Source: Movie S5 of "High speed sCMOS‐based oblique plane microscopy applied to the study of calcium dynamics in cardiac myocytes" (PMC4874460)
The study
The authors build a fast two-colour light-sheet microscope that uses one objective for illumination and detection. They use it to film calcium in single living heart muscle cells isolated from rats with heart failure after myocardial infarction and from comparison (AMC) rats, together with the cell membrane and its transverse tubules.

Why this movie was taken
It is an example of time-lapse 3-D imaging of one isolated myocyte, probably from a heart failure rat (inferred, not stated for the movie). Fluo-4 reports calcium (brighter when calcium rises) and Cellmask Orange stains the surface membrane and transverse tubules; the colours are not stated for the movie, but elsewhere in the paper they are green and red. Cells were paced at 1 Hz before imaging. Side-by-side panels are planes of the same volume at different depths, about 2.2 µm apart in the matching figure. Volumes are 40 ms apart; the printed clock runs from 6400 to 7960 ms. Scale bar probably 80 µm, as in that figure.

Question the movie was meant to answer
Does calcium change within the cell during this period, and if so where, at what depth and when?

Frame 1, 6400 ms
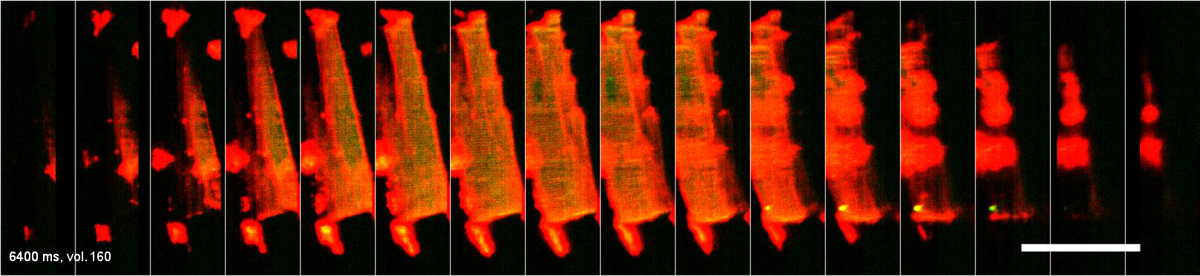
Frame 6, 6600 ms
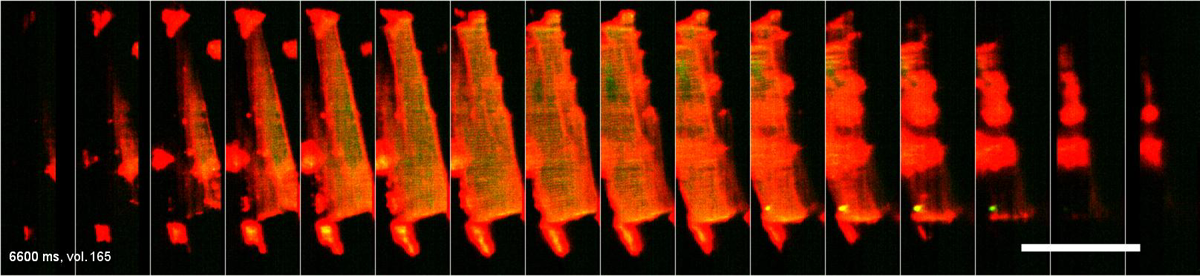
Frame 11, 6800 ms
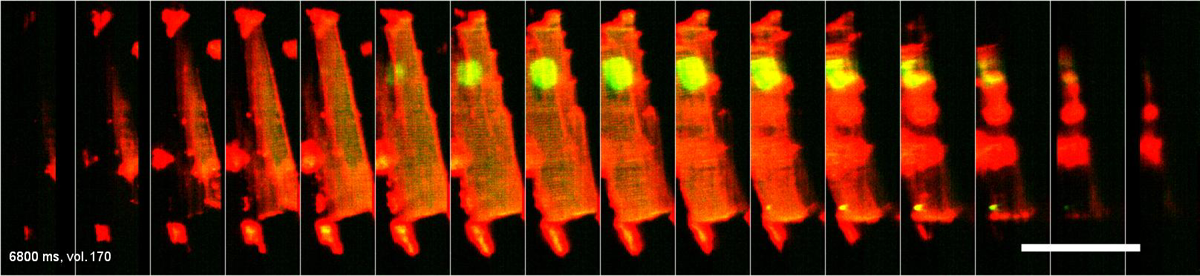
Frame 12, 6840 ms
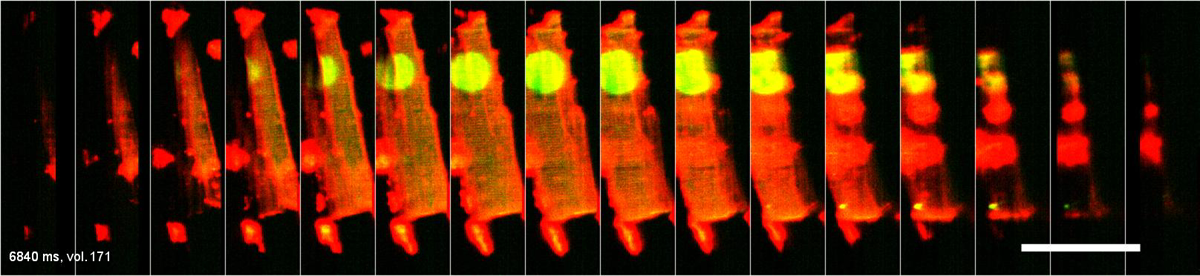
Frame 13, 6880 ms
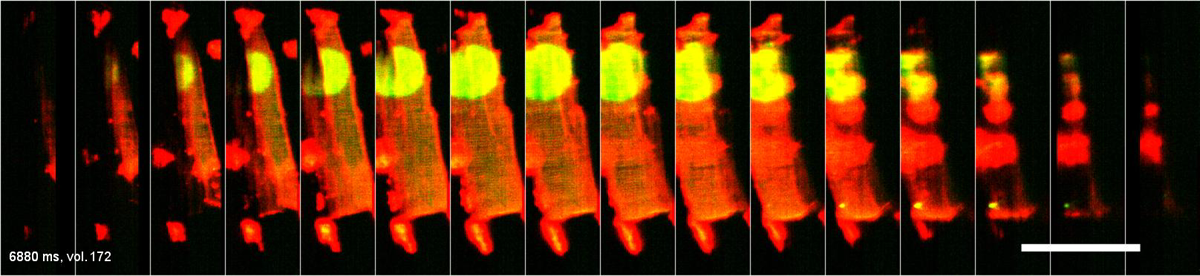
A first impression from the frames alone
A large release fails; a neighbouring site starts the wave about 0.1 s later. Seen: a multi-plane Fluo-4 release at 6520–6560 ms does not spread and still has some excess at 6600 ms. A second focus about 7 µm away (80 µm bar assumed) appears at 6640 ms and becomes the wave. Known: raised cytosolic calcium increases the opening of ryanodine receptors. Inference: the first event may have primed its neighbour, so the wave needed two linked failures or near-failures rather than one large spark. Overloaded stores acting on both sites independently is the main alternative.

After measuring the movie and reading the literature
Calcium wave builds from several flickering neighbouring releases
In the one wave filmed in one rat heart cell, the wave began after several brief local calcium releases a few micrometres apart, but the film cannot show that the failed release caused the next one.

What is missing comes first. The claim that a failed release primed its neighbour needs many waves and raw data; here there is one wave in one cell, and no other movie. The one test that could be run, whether calcium at the second site rose after the first fired, found no rise above noise.

A heart muscle cell can start a calcium wave without a beat. The first reader saw a large release fail and a neighbour start the wave about 0.1 s later. That sequence is there. Taking the bar as 80 µm, consistent with the camera width, a release up to five planes deep appears at 6520-6560 ms, shrinks from 296 to 173 µm3 and does not spread. At 6640 ms a second focus 5-6 µm away more than triples its excess, and the wave follows. In their frames both are brighter above rest than anything elsewhere in the cell.

Two things were missed. A weaker focus is present at 6480 ms, between the two sites. It clears the noise, but another spark elsewhere in the same frame is nearly as strong, and one of my own detectors did not list it. And the second focus plateaus at 6720 ms while an adjoining area 6.6-8.7 µm away leads the growth, perhaps simply as the advancing front.

The reader's refutation test was absence of excess calcium at site 2 before it fired. Excess is present and exceeds the halo of four other sparks, so priming is not refuted. But it was there before the bright failed release, and its later changes (-5, +3, +2 levels, noise about 3.7) show no gain. A small gain, or replacement of decaying calcium, would be missed. If sparks fell at random, a precursor this close has a 5-16% chance. All foci lie at the edge of the view, so hidden sites are possible.

The paper reports a single clear origin; I found no precursor mentioned. By eye, Figure 4B appears to skip the bright failed release and 4D to begin at the second focus. The Discussion does suggest that sparks could trigger adjacent clusters.

The idea is known. PMC8706945 credits Cheng et al. 1996 with large sparks as wave origins and possible aborted waves; PMC5796647 shows short-range failing spread. What remains new is one volumetric example with its spacing and delay. The sequence is seen; its cause is untested.

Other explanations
1. Strict priming: failed site 1 was a necessary cause of site 2 (about 15%). For: raised signal at site 2 before firing, larger toward site 2 than on the opposite side (27 versus 8 at 6 µm in frame 5). Against: the raised level was there at frame 3, and its later change is -5, +3, +2 with null SD about 3.7. This test is not decisive: the frame 3 calcium could have decayed and been replaced by calcium from site 1, and a gain of the 7-15 levels or less seen in other directions around site 1 is near its limit.
2. Independent firing of overloaded sites (about 20%). For: at least three other spark-like events occur in frames 3-7, e.g. (z8,y131), (z6,y154), (z5,y109), (z5,y104). Against: if events were uniform, at least one of 4 within 6-7 µm of the origin has probability 5-7%, or 12-16% for 10; post hoc, and hot spots would raise it.
3. The true origin lies outside the view at the left edge (about 15%, can coexist with the others). For: foci at x 1-5 px. Against: site 1 peaks a few pixels inside in z9-10 and growth goes inward.
4. Noise or codec artefact (<3% for sites 1 and 2; perhaps 5% for the frame 3 focus). Sites 1 and 2 exceed every other voxel of the cell in their frames. Fig. S6 shows a small step before the wave, but does not separate the sites.

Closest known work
Nearest opened: PMC8706945 (passages), a rat myocyte model of spark-induced sparks and waves. It summarises Cheng et al. 1996: large multi-site 'macrosparks' were sites of wave initiation (65%) and may be aborted waves; it also cites a simulation needing four adjacent sites. Same: aborted local release near a wave origin, multi-site initiation. Left as new: only one volumetric example with spacing (5-6 µm) and delay (80-120 ms). Cheng 1996 itself was not opened.
PMC5796647 (opened passages): late sparks correlated in space and time, forming short-range 'ripples' at about 114 µm/s. Differs: during the evoked transient, line scan.
PMC10205181 (opened passages): triggered saltatory activation of neighbouring RyR2 clusters in sparks; much smaller scale, not waves.
PMC9687412 (opened passages): review and model of sparks, clusters, mini-waves, waves; theory.
PMC9221049 and PMC13754233, opened passages: wave models. PMC5852542 (opened passages): wave initiation under acidosis, no precursors in what I read. PMC9971815 (not opened): 2-D light sheet of sparks and transients.

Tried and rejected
Repeated or spliced frames: rejected. Saturation creating the events: rejected. Noise: rejected by a 60-region null and a whole-cell scan. Blur from site 1 as the sole source of site 2's early excess: unlikely, other sparks' halos are at most 8.8 at 6 µm, although these sparks are dimmer than site 1 in frame 5 (41-49 versus 92), and blur cannot precede site 1. Measured gain of calcium at site 2 after site 1: none above noise. Two-event-only account: incomplete, since a weak frame 3 focus is present. Baseline from frames 1-3 is contaminated by frame 3, so frames 1-2 were used and checked with frames 39-40. No calibrated calcium or diffusion model: display scaling and timing within a volume are unknown.

